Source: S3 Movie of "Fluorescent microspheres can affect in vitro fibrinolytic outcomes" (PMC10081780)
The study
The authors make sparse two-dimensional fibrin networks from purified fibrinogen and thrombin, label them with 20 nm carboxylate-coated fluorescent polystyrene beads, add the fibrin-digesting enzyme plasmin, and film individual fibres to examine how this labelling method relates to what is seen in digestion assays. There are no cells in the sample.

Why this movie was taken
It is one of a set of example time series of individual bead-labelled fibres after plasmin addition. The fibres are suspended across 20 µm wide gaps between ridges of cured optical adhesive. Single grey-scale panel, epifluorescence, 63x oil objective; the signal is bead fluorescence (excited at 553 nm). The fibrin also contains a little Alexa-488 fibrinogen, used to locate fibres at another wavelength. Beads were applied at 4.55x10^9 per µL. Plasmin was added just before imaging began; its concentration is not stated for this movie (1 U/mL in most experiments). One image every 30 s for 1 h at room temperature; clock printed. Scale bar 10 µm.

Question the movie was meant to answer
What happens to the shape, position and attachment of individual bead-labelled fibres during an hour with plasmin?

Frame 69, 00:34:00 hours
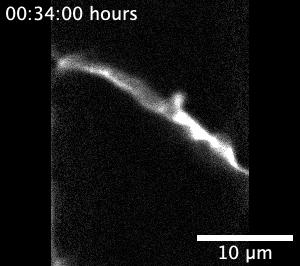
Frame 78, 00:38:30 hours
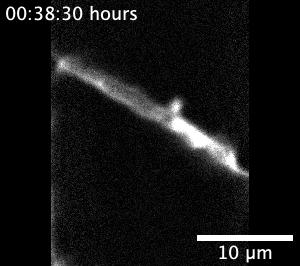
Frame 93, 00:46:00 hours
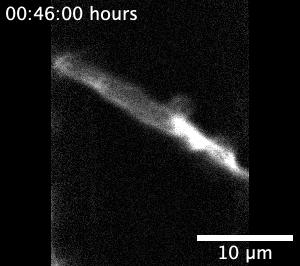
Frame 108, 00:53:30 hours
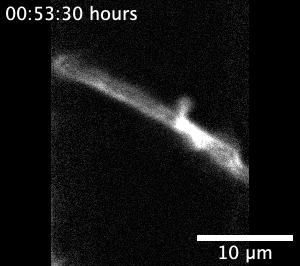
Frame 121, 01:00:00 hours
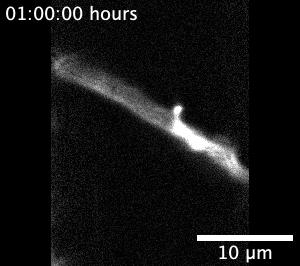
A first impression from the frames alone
Gradual rise in fibre fluctuation with no break may report hidden digestion. Seen: the upper fibre is a thin line at 27:00, then returns to a narrow state less and less, and ends as a band about 2 µm wide, while its end points move little and its total bead signal does not fall (earlier measurement). Known: thinner or less connected fibres bend more easily. Inference: plasmin may keep cutting protofibrils and lower the bending stiffness while beads or remaining protofibrils hold the strand together. The smear width would then be a digestion readout that bead intensity misses, and cutting need not have stalled after 12 minutes.

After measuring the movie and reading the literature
Slackening fibrin fibre blurs wider without breaking
In one bead-labelled fibrin fibre exposed to plasmin, the uncut strand changes over half an hour from a thin line to a 2 µm band that lost focus cannot explain; this fits the already published loss of tension in such fibres, but no plasmin-free control was available and a second uncut fibre did the opposite, so band width is not a simple gauge of digestion.

No plasmin-free, fast-imaging or refocused control exists for this movie, so why the fibre blurs is inferred. What follows concerns one fibre.

A fibrin fibre hangs across a gap, joined at its right end to a fragment of a neighbour that broke and stuck to it. The first reader saw it turn from line to band over the second half hour and proposed that hidden plasmin cutting was softening it.

The broadening is real. Width rises from about 0.65 µm to 1.8-2.2 µm in all three stretches, and no mid-strand frame is narrow after 75. Bead signal changes little, though it drifts down at left and right. Simple defocus fails: blurring a sharp frame to the late width softens both edges, while the real band keeps a crisp lower edge. Two corrections: wide frames occurred earlier, and the ends move. The left node slides and blurs, one anchor arm dims, and node-to-knob distance grows 6-9%.

A strand that loosens while its ends part has lengthened, or its anchor has. That is the state called elongation. The source paper uses this movie as its bundling example, counts 20 of 22 bundled fibres at this bead dose as elongated, and suggests partial digestion with beads holding the fibre together. A 2015 paper reported thermal motion in elongated fibres, absent in taut ones without plasmin. What remains new is only a measured time course in one fibre.

Smear width as a gauge of continuing digestion is not supported. The same strand swelled to 2.3 µm at frame 25 and was thin by frames 28-30. The only other fibre uncut for the hour, in S2, smeared within two minutes, then narrowed and ended as a sharp arch. Digestion cannot run backwards, so width also depends on support, slack and shape; 2% slack suffices for the late band. Added plasmin did not lengthen elongated fibres further in the 2015 study, and the paper's cartoon shows bundled fibres as protected.

Evidence against my own reading: motion should blur both edges, yet only the upper one spreads; and structure in the late band persists over minutes, which hints at a fixed strand within it. No second strand is resolved, but splaying is not excluded. The left anchor and left stretch pass halfway together at frame 63, before the rest, so anchor loosening may matter as much as the strand itself.

Best explanation, about 60%: tension loss in this bundled fibre with a loosening anchor. Fast imaging of slack fibres with and without active plasmin would decide.

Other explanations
(a) Falling bending stiffness from hidden cutting, the reader's reading: 20% as a contributor, under 10% as main cause. For: with assumed diameter and modulus, an intact 100-200 nm fibre would fluctuate only 0.02-0.16 µm rms, a 50 nm, 1 MPa one about 0.65 µm. Against: width fell back within 3 min at frames 25-28, and over the hour in S2. Width does not separate tension, slack, stiffness, anchor and flow.

(b) Anchor loosening as main cause: 25%. For: left stretch and node sharpness first pass halfway at the same frame, 63, before mid and right at 74-76; arm dims. Detrended, blurrier node goes with wider left strand (rho -0.40, p 0.0009). Against: that link weakens after frame 75 (-0.23, p 0.12) and is absent mid-strand (-0.08); the right stretch, next to the knob, is widest.

(c) Splaying into a taut lower strand and looser upper material: 25%, not excluded. For: crisp bright lower edge, persistent structure. Against: no two resolved strands in any single-frame window (two-peak fraction 0 throughout), and only a faint second peak, about 1 µm away, in 2 of 12 late averages; frames 86 and 92 nearly regather.

(d) Focus drift as main cause: 5%. Against: edge test. For some share: median knob sharpness falls and the ridge edge dims about threefold.

(e) Light damage with open shutter: not testable. Paper finds no significant effect on uncut share (p 0.26 and 0.34).

(a), (b) and the best reading can act together, so the numbers are not exclusive.

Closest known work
Nearest: PMC4340865 (opened; passages plus a 12,000-character stretch). Same kind of assay: bead-labelled single fibrin fibres on ridges with plasmin. 29 ± 3% elongate without cleavage and show 'thermal vacillations that were nonexistent in taut fibers not exposed to plasmin', read as lost tension. Same: uncut fibre, fluctuation as a sign of tension loss through partial digestion. Differs: no width-time curve in the parts read; not a bundled fibre. Against the reader: adding more plasmin after an hour, or waiting 24 h, gave no further extension.

Source PMC10081780 (opened): elongation after bundling, no fluctuation time course.
PMC5467299 (opened at passages): review repeating tension loss and lysis resistance.
PMC11703044 (opened at passages): lysis model with tension; no fluctuation readout in passages returned.
Rimi and Helms 2022: known only through the source paper, not opened.

Left as new: only the measured half-hour time course in one bundled fibre.

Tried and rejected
Repeated frames: none. Stage drift: <0.3 px. Uniform defocus: simulated, fails at the lower edge. Frame-wide shake or focus jumps: width is weakly tied to knob sharpness (rho -0.22 to -0.39 over all frames, all p <0.04; -0.13 to -0.28 after 75, none below 0.05), so a minor share remains possible. Splaying test by peak counting and by persistence of structure: inconclusive; peak counting had no positive control. Contour length: traced only in sharp frames over a fixed window, so no growth rate claimed. Stiffness from width: rejected, slack gives the same band. Literature searches for fluctuation as a lysis readout found no direct match.

